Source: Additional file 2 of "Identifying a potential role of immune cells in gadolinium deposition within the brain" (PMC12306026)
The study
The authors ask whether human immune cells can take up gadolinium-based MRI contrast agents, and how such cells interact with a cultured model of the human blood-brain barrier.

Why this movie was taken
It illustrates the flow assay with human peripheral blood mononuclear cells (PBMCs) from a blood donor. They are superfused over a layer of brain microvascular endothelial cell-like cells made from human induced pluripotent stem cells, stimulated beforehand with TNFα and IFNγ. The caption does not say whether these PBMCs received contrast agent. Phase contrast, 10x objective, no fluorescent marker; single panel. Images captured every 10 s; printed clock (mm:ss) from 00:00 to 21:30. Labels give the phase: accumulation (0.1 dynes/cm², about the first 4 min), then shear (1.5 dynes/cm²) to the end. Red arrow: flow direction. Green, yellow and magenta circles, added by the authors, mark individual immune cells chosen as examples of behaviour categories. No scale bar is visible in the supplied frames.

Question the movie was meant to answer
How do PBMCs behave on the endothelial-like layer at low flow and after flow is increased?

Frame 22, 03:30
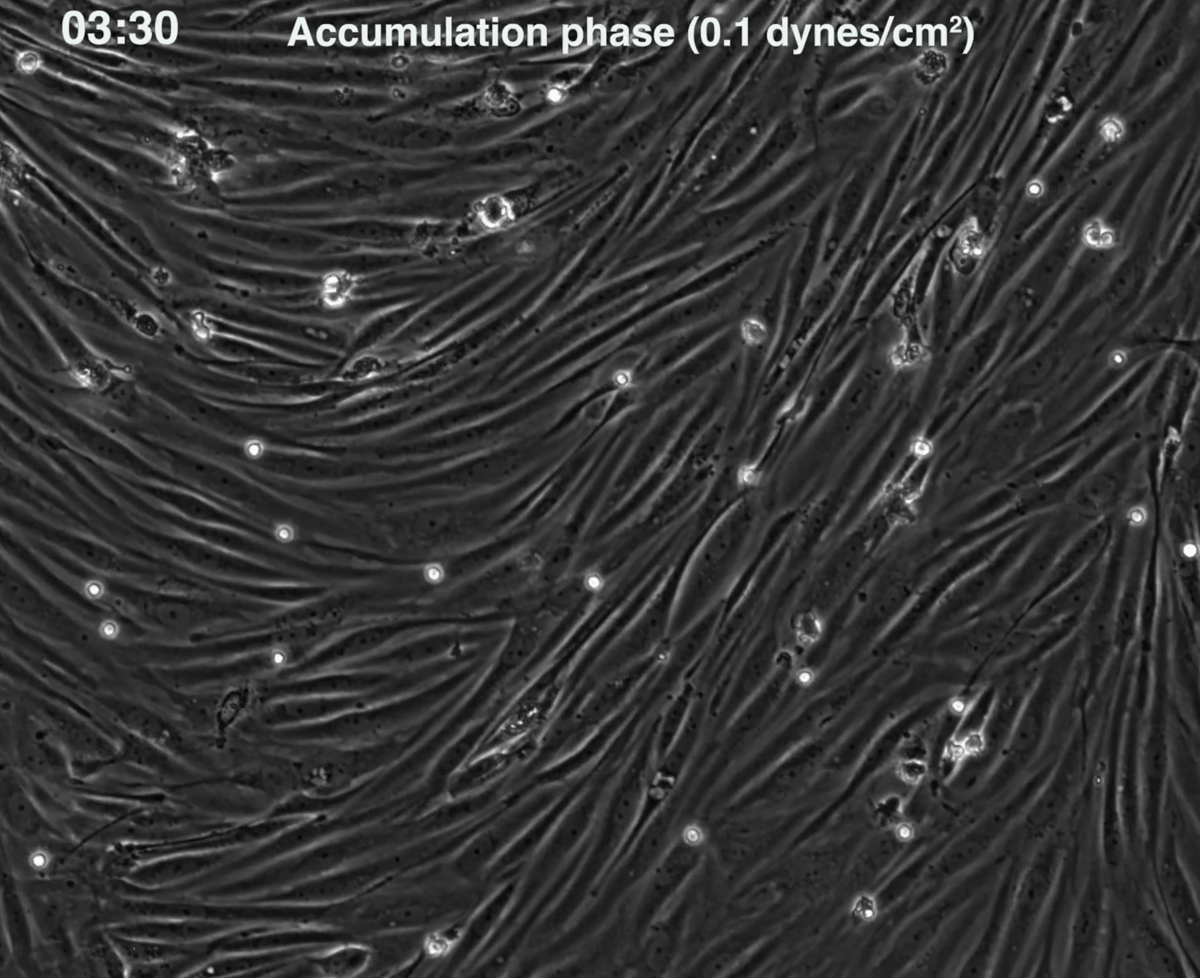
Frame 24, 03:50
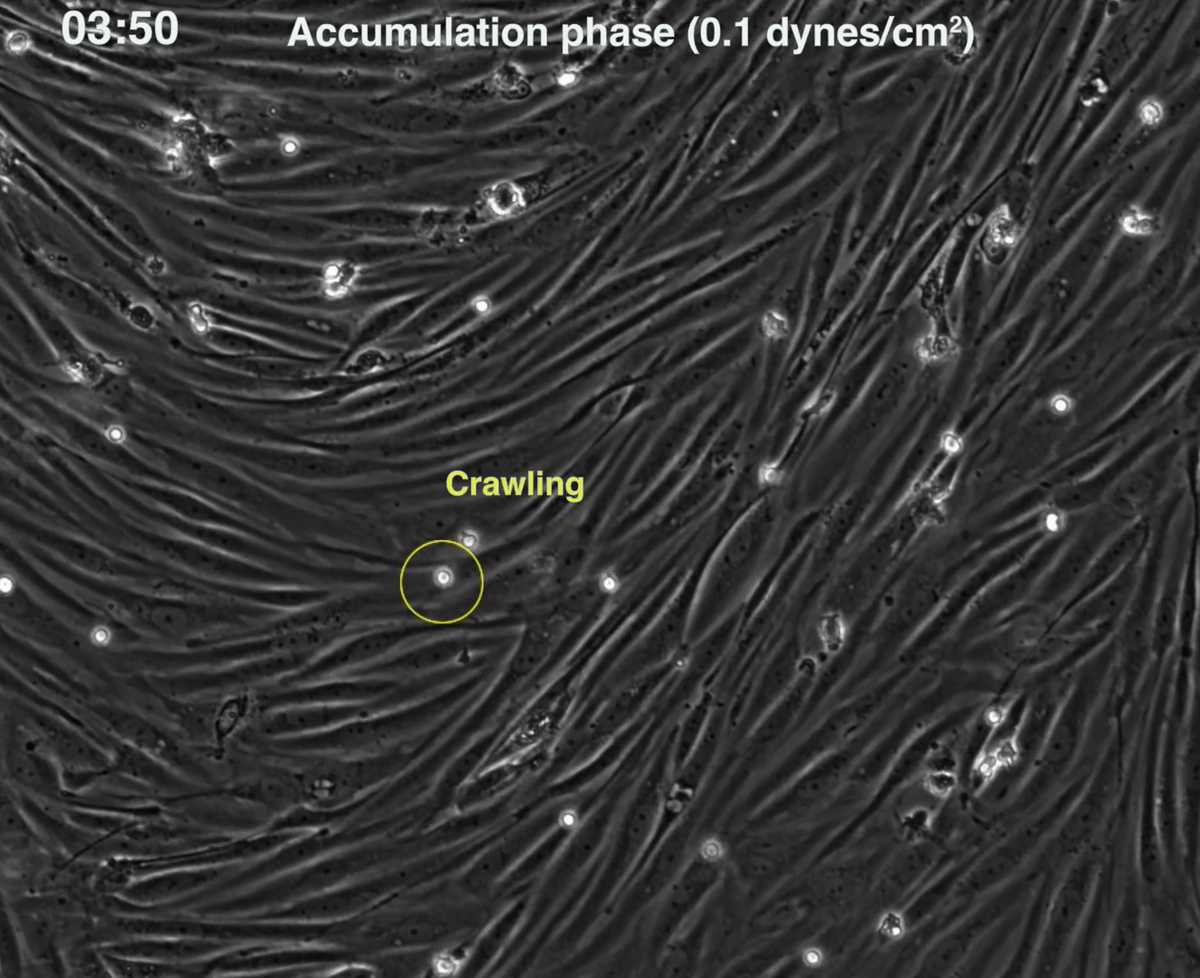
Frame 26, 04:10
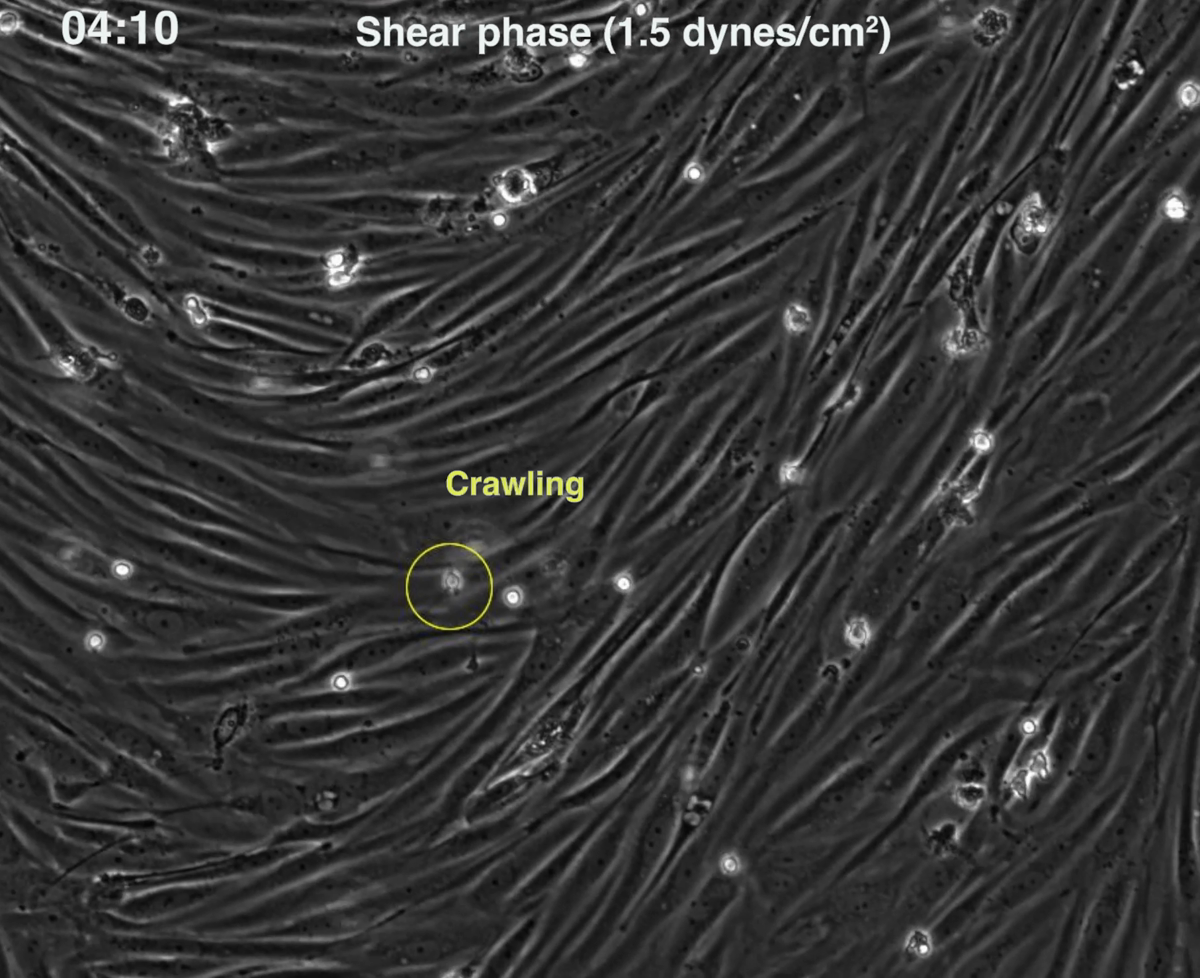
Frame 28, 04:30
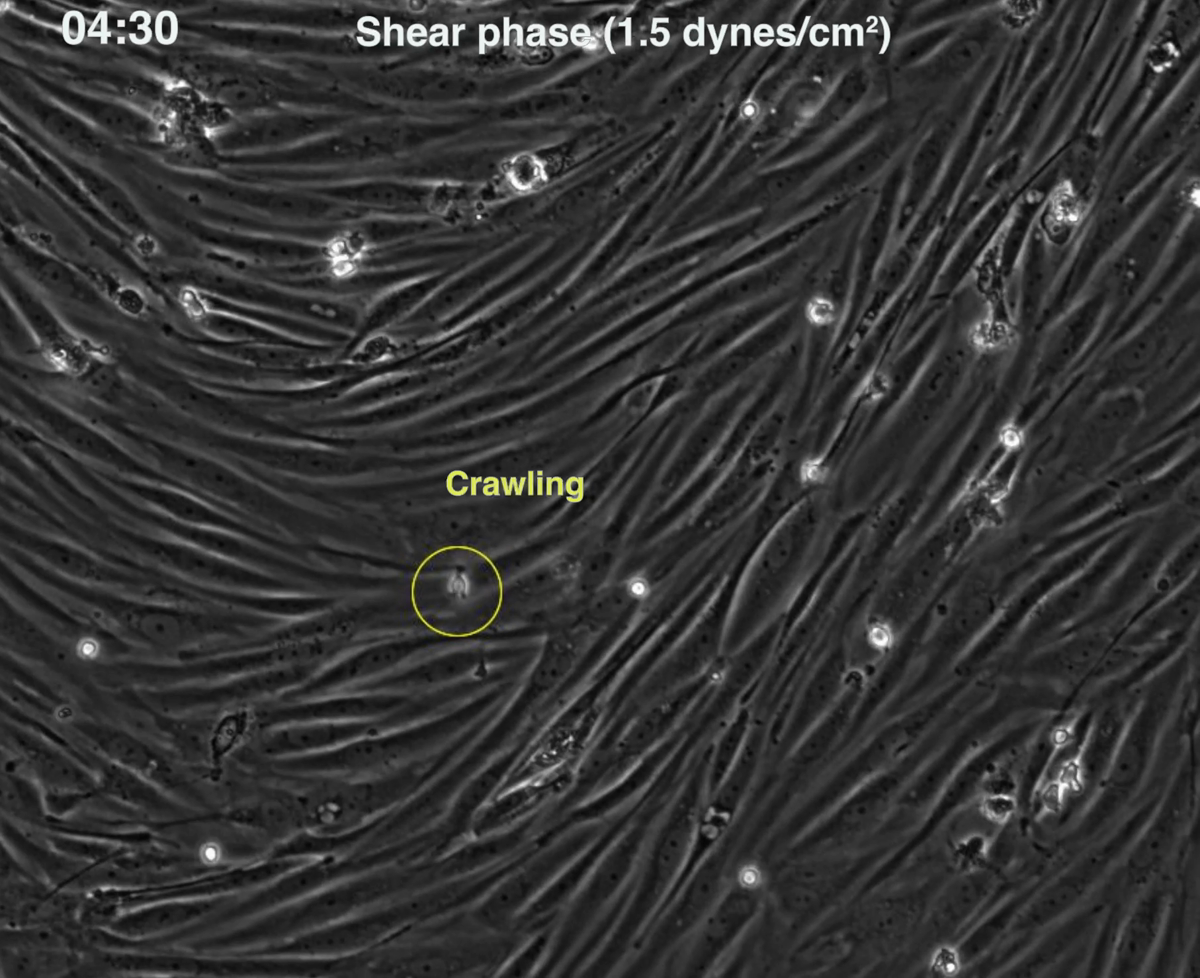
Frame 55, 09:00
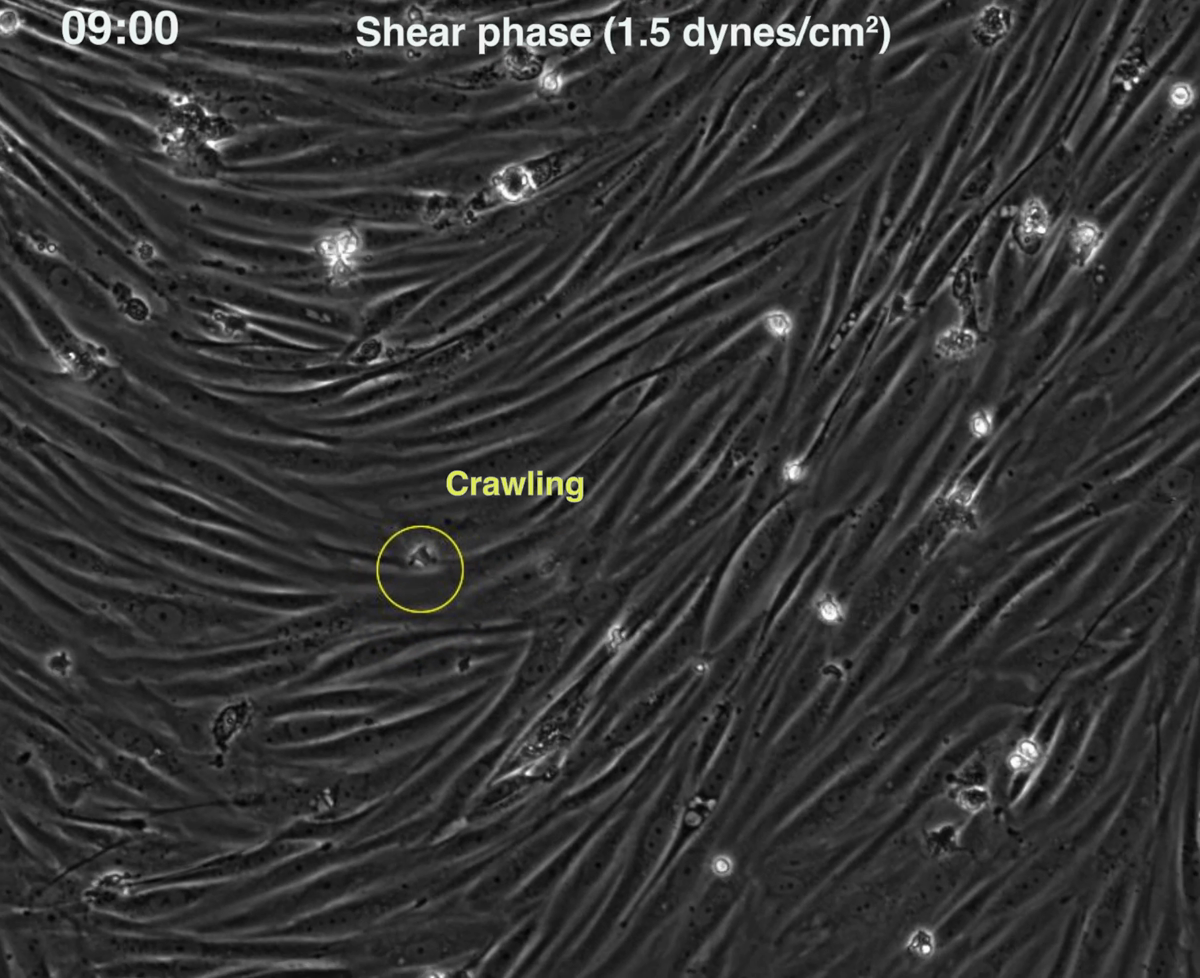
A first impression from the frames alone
Three separate moving PBMCs or pairs end their travel beside granular bodies of the culture. Seen: the strand cell advances along its strand, then pauses next to a granular body from about 08:30–10:40. The touching pair slides about four diameters and comes to rest against another granular body by 10:00. The dark neighbour of the 'Diapedesis' cell moves along the grain and reaches a granular body by about 17:10–19:00. The strand-tip cell also sits on a granular structure throughout. Established: dying cells can release attractants and expose adhesive or phagocytic ligands. Inference: damaged endothelial-like cells or debris may act as stopping points, perhaps inspected by monocytes. Chance, obstruction or sheltering from flow are real alternatives. The notes treat these bodies as landmarks, not as possible targets.

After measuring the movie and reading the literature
No clear stopping beside grainy culture bodies
Of three moving blood immune cells or pairs said to end their journeys beside grainy bodies in a cultured barrier layer, one passed its body, one pair split up and one was lost from view in contact, while landing cells were no nearer to such bodies than chance, although a small and uncertain excess appeared near them late in the film.

The decisive tests could not be run: the zooms break the tracks, so stopping distance cannot be measured for every cell, and nothing marks dying cells or PBMC type. What follows tests the pattern, not its cause.

The first reader saw three moving PBMCs or pairs come to rest beside granular bodies of the culture. I registered the zooming movie to its full field and used frame 1, before PBMCs arrive, as a map of the bodies.

All three approach a body; none is shown to end its travel at the named one. The strand cell slows at frames 48-54, advances from 37 to 6 px from a granular stalk by frame 67, stays in contact to about frame 73 and is then out of view; it is not recognisable there at 119-151. The touching pair nears a body and separates, one member leaving over plain layer. The dark neighbour passes its body at 19 px and is 60 px away by frame 134; it lingers about 20 px from a second body, then goes phase-dark, perhaps crossing the layer (crossing is inference). The bright object at the lower strand end was in the culture before PBMCs arrived.

Across the population, arriving cells are at chance: 0.06 against 0.06 within 20 px, n=99 detections. Against my reading, there is a late excess: 0.26 against 0.06 at frame 134 (n=27, p=0.0025), still p=0.033 with a stricter body list. Unblinded inspection of the seven nearest hits left three clear contacts and one probing cell on a fibre. Three of about 24 gives p=0.17 or 0.034 depending on the body list; four gives 0.053 or 0.005. The one independent recording also shows an uncurated excess. Retention by obstruction or shelter would fit this time course; attraction is not excluded.

Replication is limited. As decoded, file 3 (captioned CD4+) shows the same pictures as the main PBMC movie, and file 5 (monocytes) the same as file 4 (CD8+). An upload or hosting error is the simplest reading; cell types cannot be compared.

The passages read and Fig. 5 report arrest and behaviour categories only; the image of Fig. S6 was not opened. The nearest known result is retention of crawling mouse monocytes and debris clearance at damaged endothelium. The stopping pattern as stated is not supported; a weak late enrichment remains open.

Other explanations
(a) Selective retention by obstruction or shelter from flow, about 15%. For: chance at landing, excess at 20 min. Against: survives inspection only marginally; no bead control. (b) Attraction to, or inspection of, dying cells by monocytes, about 10%. For: 3 of 3 approaches; lingering near the second body. Against: the first body is passed at 19 px; no death marker, no cell typing, no test of approach direction over all tracks. (c) Detection artefact (bodies reshaped since frame 1, streaks): accounts for 3 of the 7 nearest hits at frame 134; compatible with the main explanation. (d) Bodies are mitotic, rounded or piled-up cells rather than dying ones: cannot tell.

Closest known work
Nearest: PMC3898614 (opened, passages): mouse Ly6C-low monocytes crawl, are retained on TLR7-stimulated capillary endothelium and clear debris of necrotic endothelial cells. Same: retention at damage. Different: in vivo, defined cells, hours. PMC8485030 (opened, passages): review proposing that endothelial damage changes or confines monocyte crawling; same hypothesis, no human culture data. PMC3220016 (opened, passages): neutrophils adhere more under flow to injured, platelet-covered HUVEC; other cells, and platelets matter. PMC3560242 (search hit only, not opened): live imaging of T cells at the blood-brain barrier. Left as new: at most an unproven late enrichment on a human iPSC-derived layer.

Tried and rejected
Uncurated end-frame test: excess within 25 px in the main movie 0.17-0.44 against 0.06-0.14 (p=0.0005-0.034); medians nearer than chance with the larger body list (p=0.0005-0.014) but not with the smaller (p=0.14-0.22). I give it little weight because streaks and reshaped bodies count as hits; this speaks against my reading until the hits are curated. The time-resolved test found no excess at landing within 20 px, though at 30 px frames 13-19 (p=0.11 or 0.054) and 24-25 (p=0.089 or 0.33) lean towards one. Frames 126, 134 and 151 largely show the same cells, so they are not three independent results. Frames 2-4 gave no detections, which does not rule out bodies changing over 20 min. The bright-cell detector misses dark flattened cells such as the neighbour. Curation was by eye and unblinded. A check registration failed after frame 69 and was redone; frames 68-69 are misaligned in the sheets and unused. Searches found no direct match; not proof of absence.

